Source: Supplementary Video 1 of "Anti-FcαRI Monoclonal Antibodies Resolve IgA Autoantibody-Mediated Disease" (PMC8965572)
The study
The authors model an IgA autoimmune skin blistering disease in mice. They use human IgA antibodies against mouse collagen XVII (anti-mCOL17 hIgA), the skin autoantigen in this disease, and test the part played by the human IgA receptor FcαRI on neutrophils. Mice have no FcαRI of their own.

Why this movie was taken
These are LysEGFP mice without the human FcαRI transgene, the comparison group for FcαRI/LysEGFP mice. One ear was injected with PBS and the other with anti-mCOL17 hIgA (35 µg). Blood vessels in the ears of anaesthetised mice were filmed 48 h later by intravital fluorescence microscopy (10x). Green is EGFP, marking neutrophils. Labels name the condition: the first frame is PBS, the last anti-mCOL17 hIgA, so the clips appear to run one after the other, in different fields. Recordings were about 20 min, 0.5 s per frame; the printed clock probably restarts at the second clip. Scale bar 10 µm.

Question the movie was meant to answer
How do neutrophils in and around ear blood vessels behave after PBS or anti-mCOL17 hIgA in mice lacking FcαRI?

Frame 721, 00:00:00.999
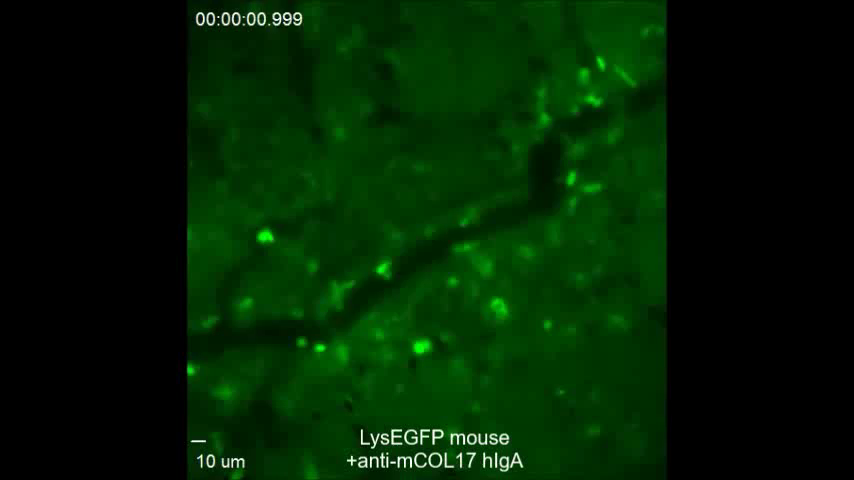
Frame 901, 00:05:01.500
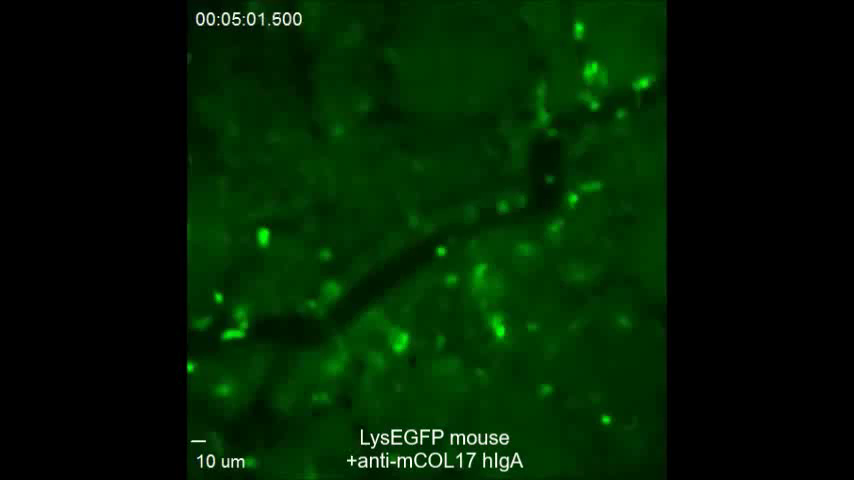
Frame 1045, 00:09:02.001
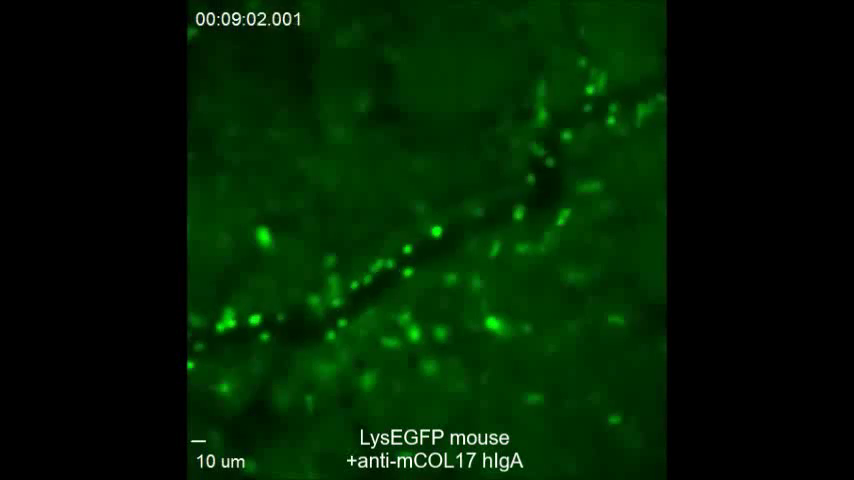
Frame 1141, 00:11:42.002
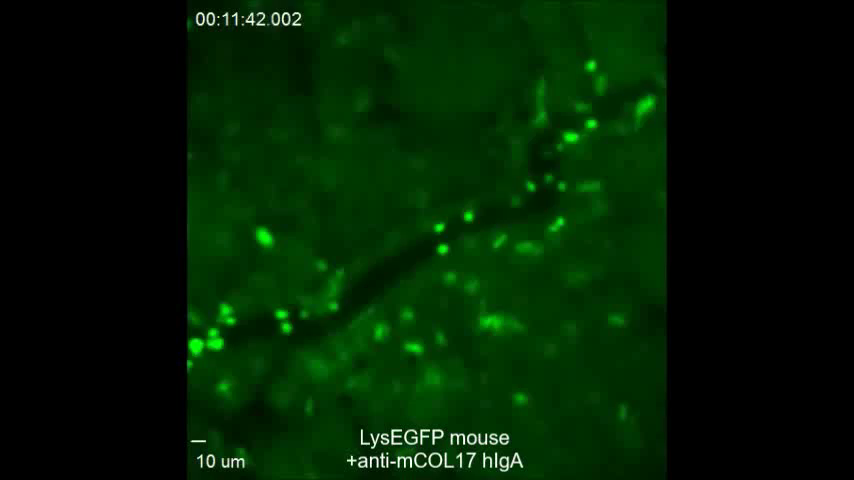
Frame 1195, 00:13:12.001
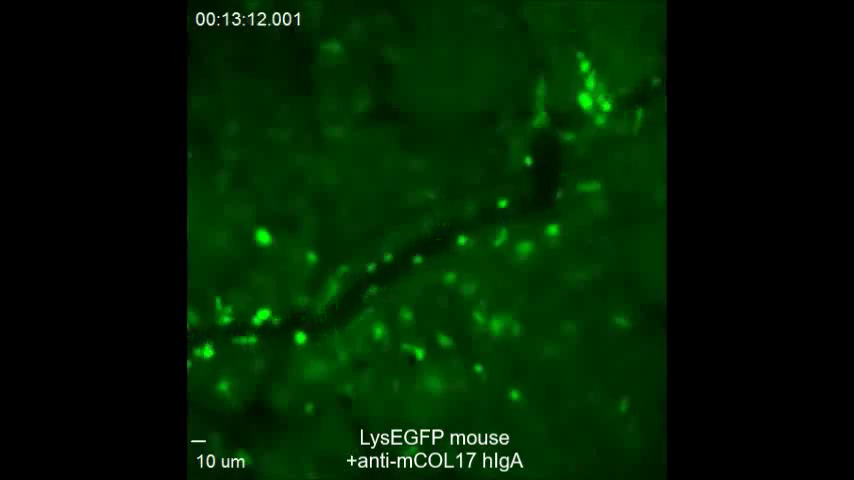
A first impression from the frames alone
Dim, nearly fixed EGFP-positive cells lie beside all three places where rolling neutrophils slow or pack. Seen: an upright dim rod and a horizontal rod keep nearly the same places beside the bend for most of the recording. A dim cell stays against the upper wall by the junction, and dim cells border the feeder mouth in the first minutes. These are also the places where my notes found braking, packing or holding. I had explained the sites by low shear or sticky endothelium alone. Established: lysozyme M reporters also label monocytes and macrophages, and perivascular macrophages in skin can release neutrophil chemoattractants. Inference: resident macrophages may mark or create the sticky patches, even without FcαRI. Branch points could equally attract both macrophages and slow flow, so the match may be geometric.

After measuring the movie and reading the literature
Still cells do not clearly mark sticky spots
Three dim green objects really do sit still beside one blood vessel in the antibody-treated ear, but passing neutrophils linger mostly at three places where branches join, and beside only one of the three still objects, so a link with resident cells is not supported.

The decisive tests could not be run: there is no macrophage stain, no depletion, no flow measurement and no second usable vessel. Everything below is one vessel.

The first reader saw dim, nearly fixed green cells beside three places where rolling neutrophils slow, and suggested that resident macrophages mark or create sticky patches without the IgA receptor.

The cells are partly as described. Three of the four named cells or groups (upright rod, horizontal rod, upper-wall cell near the lower junction) stay within about 1.5 px for 20 minutes. Those at the left feeder mouth shift by about 8-16 px, and the first site fills with bright neutrophils. Fixed objects are common: 19 persist through all quarters of the clip, scattered over the field.

I straightened the vessel and measured how often a bright wall position was still bright 10 s later. Of the three truly fixed cells, one, the horizontal rod, lies beside above-median lingering (82nd percentile); the others are at the 17th and 35th. Of ten stationary objects, three are above the median. So the link is not supported. It is not excluded: imaginary markers set 25 px outside the nine dwell peaks scored above the median in eight of nine cases but at or above the 90th percentile in only three, and a rank-correlation version failed this control altogether, so I do not rely on its negative result.

My alternative is also limited. All three branch mouths or junctions have a wall at the 79th percentile or higher, including the three strongest peaks. But the bend corners do not (0 of 2), five of nine peaks lie within 35 px of a branch or bend when about half the wall does, and the correlation loses significance without the left mouth or with only the landmarks drawn in Fig. 2A. I hold merging feeder traffic at branch mouths at about 60%. Shear is an inference, and crowding there inflates the measure.

What the fixed objects are is undecided: resting neutrophils, macrophages or, for the rods, autofluorescent structures. Videos 3 and 4 duplicate 1 and 2, so there is no replication.

The paper reports minimal recruitment in these mice and does not discuss this in the text and Figs 1-3 that I read. The nearest paper, PMC9672103, placed under 20% of neutrophil exit hotspots near macrophages and about 70% near mast cells, and PMC6008471 found leukocyte adhesion at vessel expansions. Nothing new is established here.

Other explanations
1. Perivascular macrophages make or mark sticky wall (the reader's reading). For: LysM reporters also mark monocytes/macrophages (established); horizontal rod at the 82nd percentile, though 33 px from the wall; mouth coincides; on the lower wall the partial correlation with fixed cells is rho -0.26, p 0.083. Against: upright rod 17th and junction cell 35th percentile; 7 of 10 stationary objects at or below the median; mouth cells move. The test has limited power, so not excluded. About 8%.
2. Lingering peaks with no single spatial rule (chance arrests and crowding late in the clip). For: 4 of 9 peaks are at no landmark and counts match wall coverage. About 25%.
3. Unlabelled mast cells or pericytes: untestable here, about 5%.
Identity of the fixed objects, a separate question: resting or lodged neutrophils, macrophages, or for the rods autofluorescent fibre or debris (they hold brightness while tissue falls 57 to 51; 0-2 of 239 frames show a bright cell along most of the rod bodies). Cannot be told apart with one colour.
Pure artefact is rejected for the existence of the fixed objects (steady over 239 kept frames after drift correction).

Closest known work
Nearest: PMC9672103 (opened): LysM-EGFP mice with labelled perivascular cells; about 70% of neutrophil exit hotspots lay near mast cells and under 20% near macrophages, which were more abundant and evenly spread; mast-cell loss did not alter rolling or firm adhesion. Same: do perivascular cells mark hotspots? Differs: TNF, pericyte crossing rather than lingering in the lumen, labelled cells.
PMC6008471 (opened): leukocytes adhere preferentially at vessel expansions. Same: geometry matters. Differs: pial vessels and microfluidics, not skin.
PMC7066238 (opened): LysM-eGFP imaging in anti-COL7 IgG skin disease; eGFP marks neutrophils and monocytes; cites Abtin 2014 on perivascular macrophages in bacterial skin infection. Differs: IgG, multiphoton.
Abtin 2014: not open, title only, a lead. PMC10407253: abstract only, adhered neutrophils can trigger later hotspots.
Left as new: nothing established; only an unproven one-vessel description.

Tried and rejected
Rank correlation of dwell with distance to fixed cells: dropped as evidence because it failed its positive control. Reader-only cell list gave p 0.045 on one wall, driven by the mouth; without the mouth the fixed-cell correlation turns positive (+0.09, +0.56). A pooled 'rods' percentile (59th/14th) hid that the horizontal rod is at the 82nd and the upright rod at the 17th. Geometry including bends: bends do not hold up. Drift as cause of fixity: rejected. Fixed-object counts across clips as an IgA effect: rejected, since display scaling and focus differ. Identity by brightness: rejected, 10x widefield, one colour.

